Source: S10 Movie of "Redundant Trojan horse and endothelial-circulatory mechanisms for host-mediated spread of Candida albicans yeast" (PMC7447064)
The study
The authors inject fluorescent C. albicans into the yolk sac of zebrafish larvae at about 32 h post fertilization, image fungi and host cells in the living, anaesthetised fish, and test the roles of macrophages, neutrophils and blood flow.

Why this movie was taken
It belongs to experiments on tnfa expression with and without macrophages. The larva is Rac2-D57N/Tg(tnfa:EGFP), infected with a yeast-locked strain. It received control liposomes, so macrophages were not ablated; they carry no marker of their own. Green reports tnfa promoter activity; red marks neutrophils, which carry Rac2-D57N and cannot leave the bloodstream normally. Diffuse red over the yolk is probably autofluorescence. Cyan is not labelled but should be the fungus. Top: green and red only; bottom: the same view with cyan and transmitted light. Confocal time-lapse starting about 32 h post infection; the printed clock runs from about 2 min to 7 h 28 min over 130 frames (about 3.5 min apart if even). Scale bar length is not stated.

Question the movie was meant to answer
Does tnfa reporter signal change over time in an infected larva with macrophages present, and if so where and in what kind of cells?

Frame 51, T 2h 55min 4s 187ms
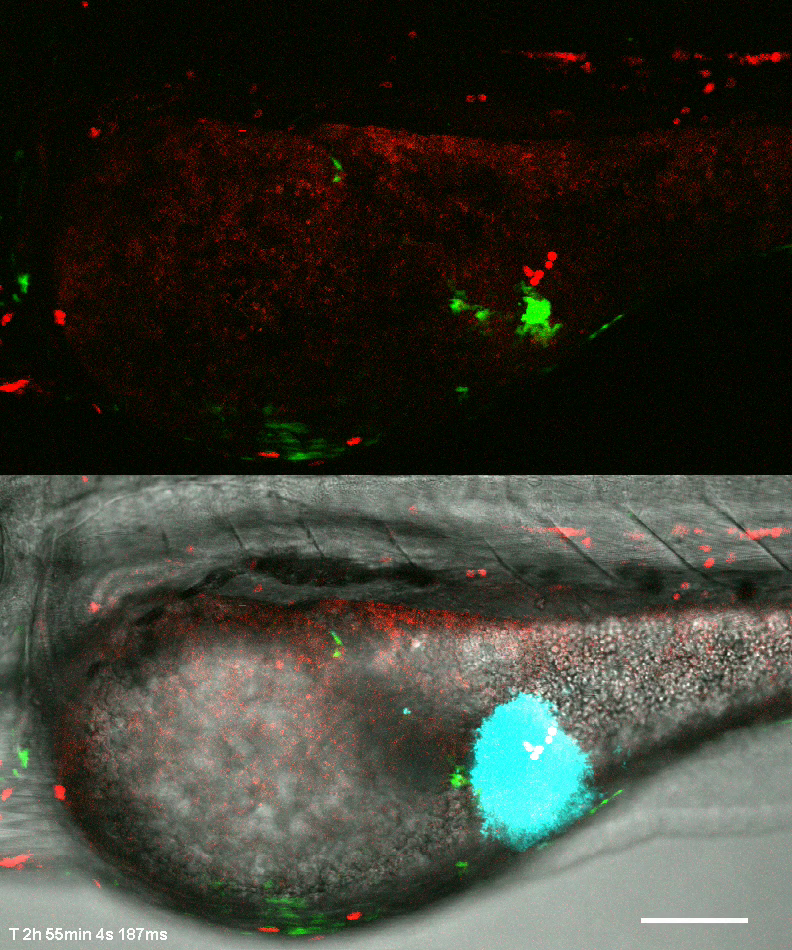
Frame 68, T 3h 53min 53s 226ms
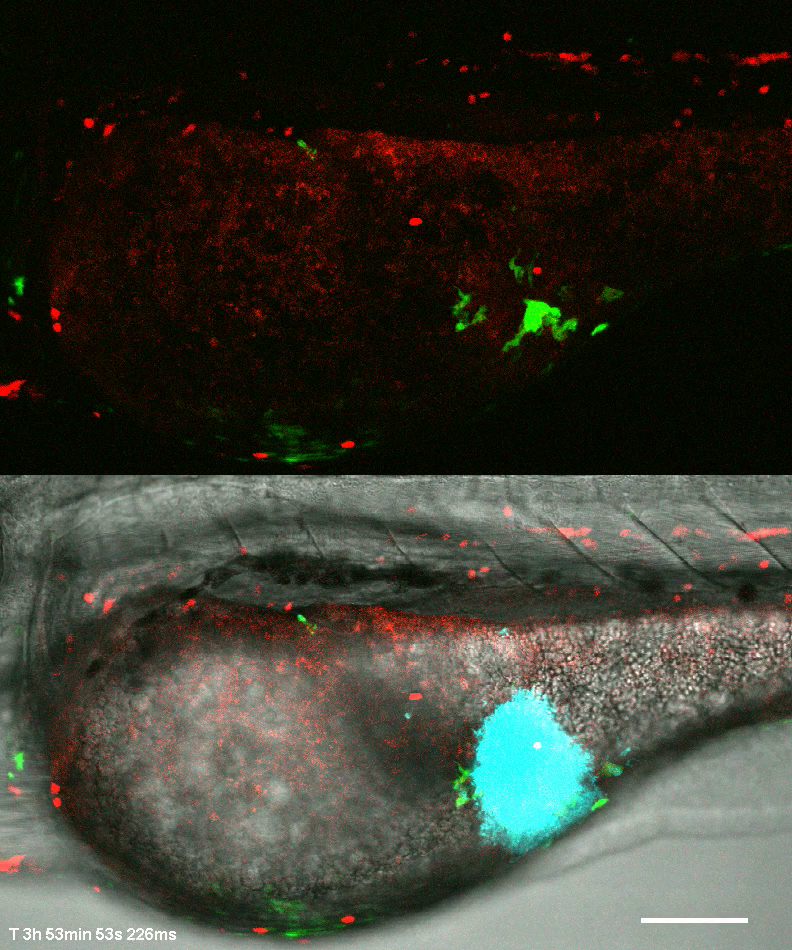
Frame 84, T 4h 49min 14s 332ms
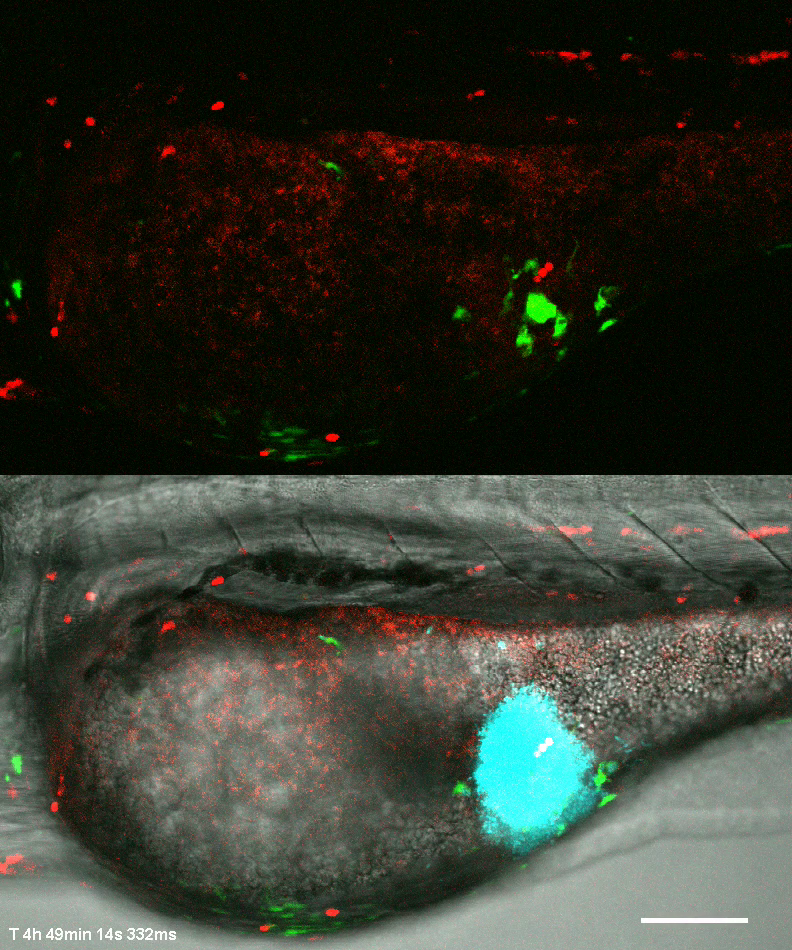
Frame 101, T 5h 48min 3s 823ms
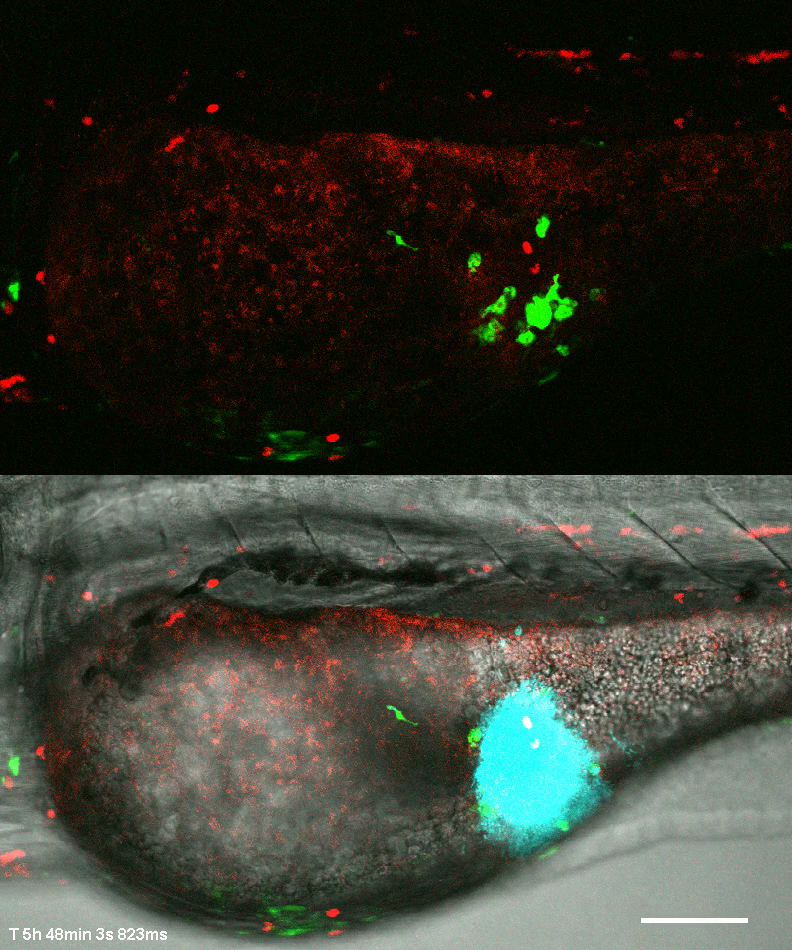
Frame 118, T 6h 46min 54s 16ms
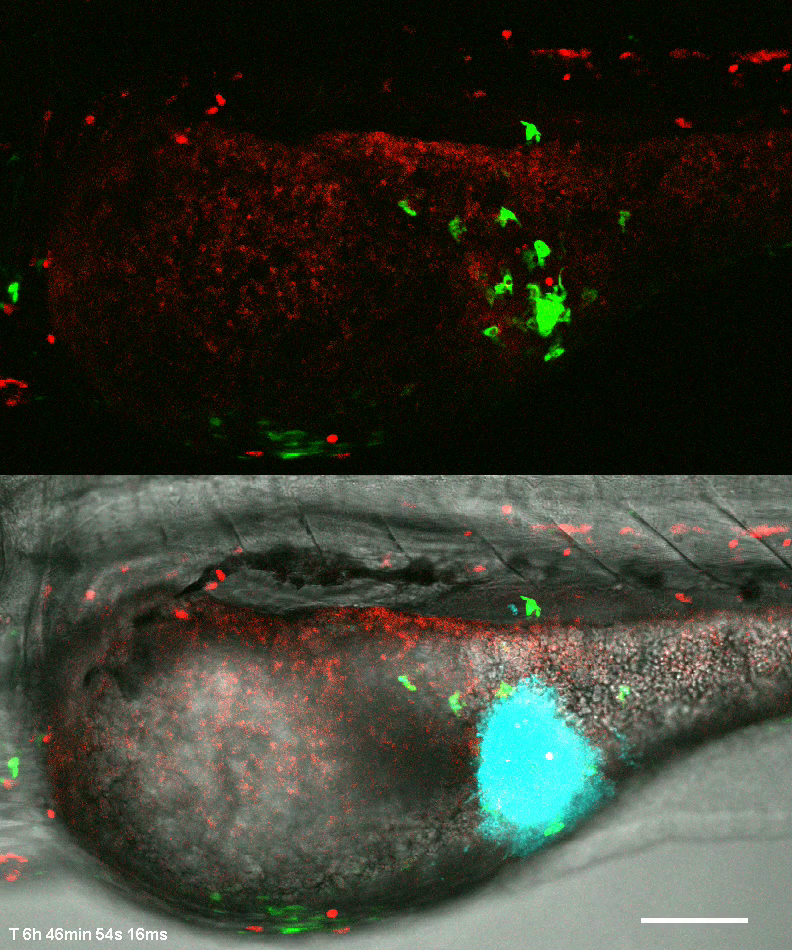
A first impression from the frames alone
Neutrophils are held repeatedly at one dorsal site beside the fungus, then clear. Seen: from about 2 h 3 min, Rac2-D57N neutrophils stop at nearly the same place. A file becomes a cluster lasting about an hour (present to frame 52, gone by 56). Files or single cells return around frames 67-78, 84-89, 101-107 and 111-122, and most are round or elongated with no clear reporter. Before frame 35 they only passed through. Known: these neutrophils are largely confined to vessels. Inference: a superficial yolk vessel, possibly a loop of the subintestinal plexus, may be narrowed by the growing yeast or have locally activated endothelium, perhaps under tnfa from the adjacent core. If so, the infection alters blood flow or adhesion without extravasation.

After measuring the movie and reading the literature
Neutrophils park in a vessel bend, as elsewhere
In one infected zebrafish larva, neutrophils following a thread-like path over the yolk, probably a small vein, stopped four times for about 30 to 60 minutes at one bend over the fungus, but such repeated stops were also common away from the fungus in the same fish and in a second one.

First, what is missing: no movie of uninfected Rac2-D57N larvae is listed, and this one has no vessel label, depth or flow measurement. Any claim about cause is untested.

The observation is real. Neutrophils crossing the yolk follow one V-shaped track, probably a subintestinal vein, since the paper's endothelial images show such loops over injected fungus and these neutrophils are said to be confined to blood. Through frame 34 they pass the bend over the fungus within a frame; a wider window that allows for early drift gives the same result. Then they park there four times: 18, 15, 11 and 9 frames, about 60, 50, 35 and 30 minutes. Elsewhere on the track stays last at most 4 frames. The first group stacks into a file, loosens and leaves. Parked cells are mostly without reporter.

The reading that fungus or tnfa holds them is not supported. Counting long stays over the whole panel gives 18 sites in this larva, and 13 of the 18 are used at least twice; several others also start late. In S16, with wild-type fungus, 13 of 18 sites are used repeatedly, many stays are 90-167 px from fungus, and a cluster forms off the main mass. Arrests in the main movie shorten while green signal and yeast outline increase. Green cells lie within 4 px in only 6 of 53 arrest frames. In macrophage-depleted S17 a pair sits beside fungus for hours with almost no tnfa signal, and the paper finds neutrophil area over yeast not significantly altered when tnfa is lost, though in normal neutrophils. Altered flow is not shown: traffic changes are weak and trunk traffic falls too.

In favour of a local effect remain the position over the fungus, the two empty hours, the bend being the only holding point on that track, and a mock-infected still with few or no red cells over the yolk. One larva cannot decide.

The paper reports none of this in the passages, five figures and four supplements read. The nearest opened papers show transient microcolony blockage at zebrafish vessel branches and vessel-trapped defective neutrophils. What is left is a description of timed arrests at one bend in one fish. I judge it ordinary stop-and-go of defective neutrophils, 75%. Dwell times in mock-injected Rac2-D57N siblings with labelled vessels would settle it.

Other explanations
1. Local inflammatory adhesion near the fungus (any signal, tnfa included), about 12%. For: position, onset after 2 h, green area in the region rises (mean 556 px in frames 1-34, 775 in the first arrest, 1057, 1353, 1877 by 115-130). Against: arrests shorten (18, 15, 11, 9 frames) while green rises; green core is present in the arrest-free 2 h; in clodronate-treated S17 a pair stays beside the fungus for much of 7 h with almost no tnfa signal (n = 1, wild-type fungus, vessel unknown); S9 Fig B shows neutrophil pixels over yeast not significantly changed by macrophage loss while tnfa signal is lost (these are normal neutrophils and an area measure, not dwell). Fig 4B does show slightly fewer neutrophils after macrophage loss. 
2. Narrowing of the vessel by yeast, about 8%. For: outline grows 9385 to 11565 px by frame 35. Against: only to 12838 afterwards, arrests do not worsen, no lumen seen. 
3. Contact with green macrophage-like cells, about 3%. Visible at times, but within 4 px in only 1 of 18, 0 of 15, 4 of 11 and 1 of 9 frames of the four arrests. 
4. Extravasation or artefact, about 2%. Cells enter and leave along the same path, the cluster changes shape, and tissue is registered. 
Altered blood flow: not shown. Anterior-limb occupancy 11 of 34 versus 17 of 96 frames (p = 0.09); limb cells present in 12 of 62 frames with the bend occupied and 5 of 34 with it empty; trunk traffic also falls, 1.8 to 1.5 cells per frame; transmitted-light flicker falls 21.5 to 16.1 on the path, with some offset lines changing little, but early drift and 3.5 min sampling prevent a reading.

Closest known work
PMC7447064 (opened, source): same fish, neutrophils said to be vessel-confined; no dwell data. 
Nearest event: PMC12431238 (opened). Mycobacterial microcolonies attach at vessel bifurcations in zebrafish larvae and block flow for minutes to about 3 h, then detach. Same: transient, place-linked hold-up within vessels during infection. Differs: bacteria, brain, flow measured. 
Nearest cell state: PMC7491649 (opened). mfn2-deficient zebrafish neutrophils accumulate in vessels and fail to adhere firmly. Differs: no infection focus or timed stays. 
PMC11710454 and PMC7303150 (abstract openings only): neutrophils stall mouse brain capillaries. 
PMC3199325 (Rac2 source paper): not available. 
What is left as new: only the description of four timed arrests at one bend over a fungal mass in one Rac2-D57N larva.

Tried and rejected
My first draft treated repeated return to one bend as the special feature; the whole-panel count (13 of 18 sites in this movie, 13 of 18 in S16) removes that, and I lowered the score. The first draft also gave green-cell contact 10%; contact in 6 of 53 frames cuts it. Flow change from traffic and flicker: inconclusive. S8 z-series: another larva. S14: decoded at 36 x 30 px. Cyan/red overlap: a merged projection cannot give depth. In S11 and S17 the mask can pick up orange yolk autofluorescence, so their counts in a check are not relied on beyond visible cells.

